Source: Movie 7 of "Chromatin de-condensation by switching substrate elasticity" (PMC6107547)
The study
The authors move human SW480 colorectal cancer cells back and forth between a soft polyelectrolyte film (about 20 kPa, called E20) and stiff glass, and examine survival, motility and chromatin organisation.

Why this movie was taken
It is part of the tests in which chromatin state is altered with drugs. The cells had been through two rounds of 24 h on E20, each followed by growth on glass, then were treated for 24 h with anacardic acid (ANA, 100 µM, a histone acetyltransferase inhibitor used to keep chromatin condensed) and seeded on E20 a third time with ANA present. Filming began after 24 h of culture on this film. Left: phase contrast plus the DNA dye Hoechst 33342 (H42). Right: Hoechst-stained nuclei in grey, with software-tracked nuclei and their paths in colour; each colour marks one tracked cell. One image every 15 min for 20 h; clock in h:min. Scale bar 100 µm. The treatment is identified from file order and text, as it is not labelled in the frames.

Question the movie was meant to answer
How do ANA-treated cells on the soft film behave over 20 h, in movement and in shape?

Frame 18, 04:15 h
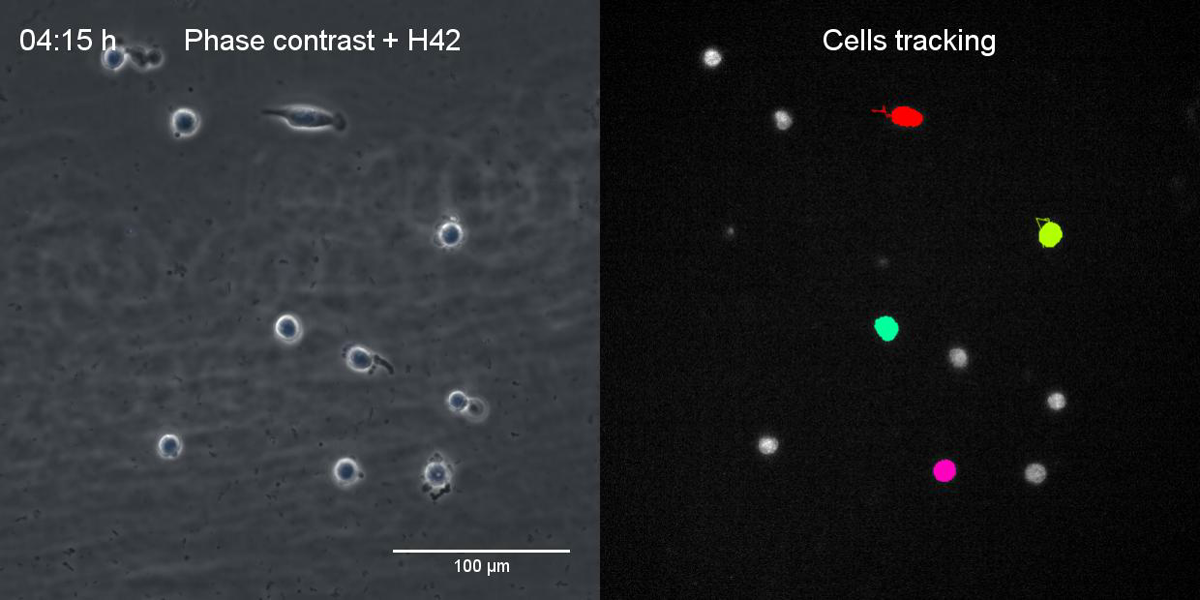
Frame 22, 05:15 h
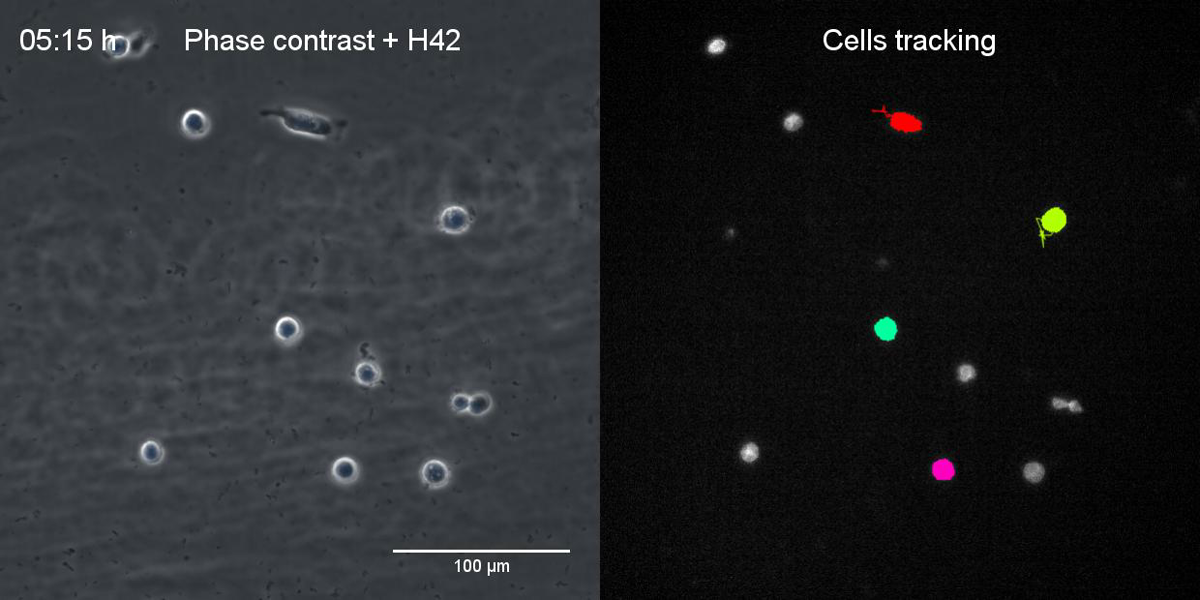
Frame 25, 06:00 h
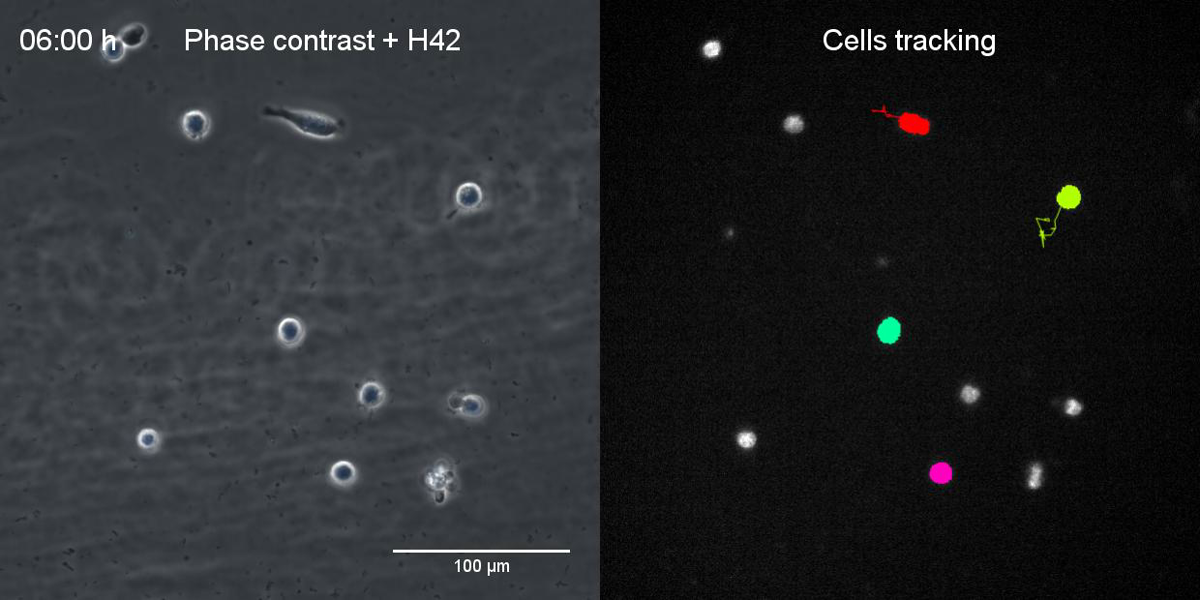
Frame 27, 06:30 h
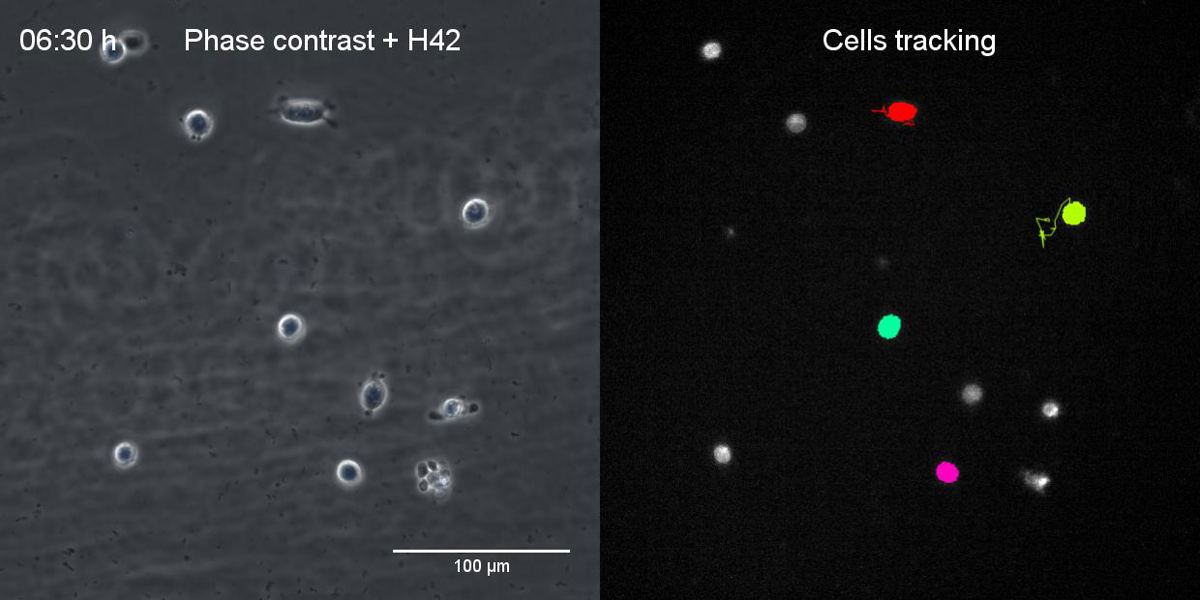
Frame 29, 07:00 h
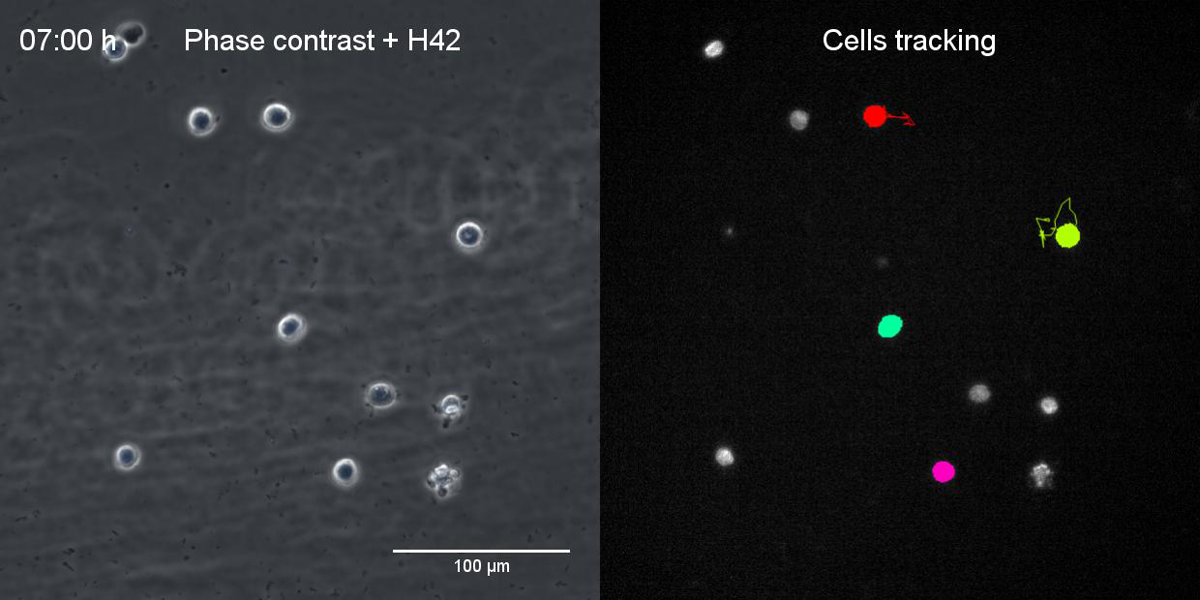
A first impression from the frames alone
A whole nucleus passes through a bleb neck, and the bleb becomes the new cell body. Seen: Hoechst stays in one lobe until 04:45, sends a nub toward the neck at 05:00, forms a dumbbell at 05:15–05:30, and lies mostly beyond the neck by 06:00. The emptied old lobe is then drawn in. Known: blebs normally exclude the nucleus, and squeezing through constrictions can rupture nuclei. Inference: cortical pressure without any outside confinement can drive nuclear transit and relocate the cell body, even under a drug meant to keep chromatin condensed. The cell probably survives into the pair. The background does not predict this.

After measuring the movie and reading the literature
Nucleus squeezes into a cell's own bulge
In one of the four cells seen making large bulges, the whole nucleus squeezed over about an hour through a narrow waist into the cell's own bulge and rounded up again; what drove it was not tested.

First, the limits: this is one event in one cell. No force, membrane or nuclear-envelope marker exists, so its cause and any nuclear damage are untested.

Nine cells were followed over frames 4-24; four made large dark blebs, and in three of them the nucleus stayed put. The fourth, an untracked cell on the right, blebbed from 00:45 without moving its nucleus. From about 03:00 it carried one large DNA-free bulge joined by a narrow neck. At 05:00 a nub of nucleus had crossed; at 05:15 and 05:30 the nucleus was an hourglass with its waist at the neck; by 05:45 most was in the bulge.

The share of Hoechst in the old lobe went 0.98, 0.86, 0.62, 0.42, 0.20, 0.09 while the total stayed at 37.9-42.0k. The exact shares depend on where the neck is drawn: a single fixed line gives 0.97, 0.85, 0.52, 0.58, 0.24, 0.15, with one small reversal. The direction does not depend on it. The waist of the DNA was about 2.8 µm, against 9-10 µm at rest. Dirt on the film did not move. Touching and dividing cells look different, and a rigid rotating cell would not draw out its nucleus. I take the transit as real.

The old lobe shrank as it emptied. The former bleb was the nucleated body for about half an hour. The nucleus had moved 10 µm by 06:00 but was only 6 µm from its start at 06:30, so lasting relocation is not shown. It re-rounded with the same signal, and the cell later joined a neighbour and spread.

Contraction of the old lobe or neck is the likeliest drive, but blebbing alone did not move the nucleus in three of four cells, or earlier in this one. The ANA argument has no support: Fig. 5 gives 28% heterochromatin for the population, not for this nucleus, and there is no matched untreated event. No second case was found in five movies, with a search that is weak in crowds and for coloured nuclei.

The paper says only that ANA cells 'were still able to alter their morphology'; Figs 5 and 6 and the supplement text do not show it. The nearest paper opened describes contractile bleb necks in confined melanoma cells. What is left as new is the nucleus crossing such a neck without outside confinement, once. Next: fast 3D imaging with membrane, myosin and NLS reporters, with and without blebbistatin and ANA.

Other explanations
1) Mitosis or failed division, 3%: for, the dumbbell; against, no plate, no two masses afterwards, same single nucleus; mitoses in Movie 5 look different. 2) Two touching cells, 2%: for, two lobes; against, the right lobe had no Hoechst for over an hour and the left ends nearly empty; touching cells in Movie 6 show two nuclei. 3) Rigid rotation or tumbling, 5%: for, 15 min gaps, lobes swing in frames 14-18, neck estimates wander by 6 px; against, the nucleus itself is an hourglass in successive frames. 4) Apoptotic fragmentation, 2%: for, a neighbour dies at 06:00; against, the nucleus re-rounds with the same signal to 07:15 and is intact at 12:00. 5) Drive by adhesion or microtubule pulling from the bulge side, about 25%, not separable. 6) Focus, bleaching or drift: excluded by shape change in both channels, stable total and fixed dirt.

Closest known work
Nearest paper opened: PMC8253594 (passages), leader blebs of confined melanoma cells with myosin and cofilin enriched at the neck between bleb and cell body. Same: a large bleb with a distinct, contractile neck. Differs: external confinement, and the passages returned do not describe the nucleus crossing the neck. Left as new: the nucleus crossing, in one unconfined cell. PMC4328143 (passages): stable-bleb cells driven by cortical contractility; no nuclear transit in the passages returned. PMC9337749 review (passages): the nucleus appears only as a confinement sensor. PMC6627020 (abstract only): hourglass nuclei in outside pores. PMC6590062 (abstract only): vimentin rings deform the nucleus early in adhesion, a cell-made ring, no passage. Recalled lead, searched for but not found: cortical oscillations in which a moving constriction carries cell contents from side to side.

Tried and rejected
An automatic principal-axis split misplaced the neck; replaced by the phase neck and tested for placement. A plain dumbbell detector gave 2 frames in the main movie and 46, 23, 6 and 77 in Movies 6, 5, 1 and 3, on the montages viewed for Movies 6, 5 and 3 mostly touching cells. My earlier statement that the displacement is undone within 30 min was wrong: it held for x only; the net shift is 6 µm. DNA leakage or nuclear rupture cannot be tested with Hoechst.

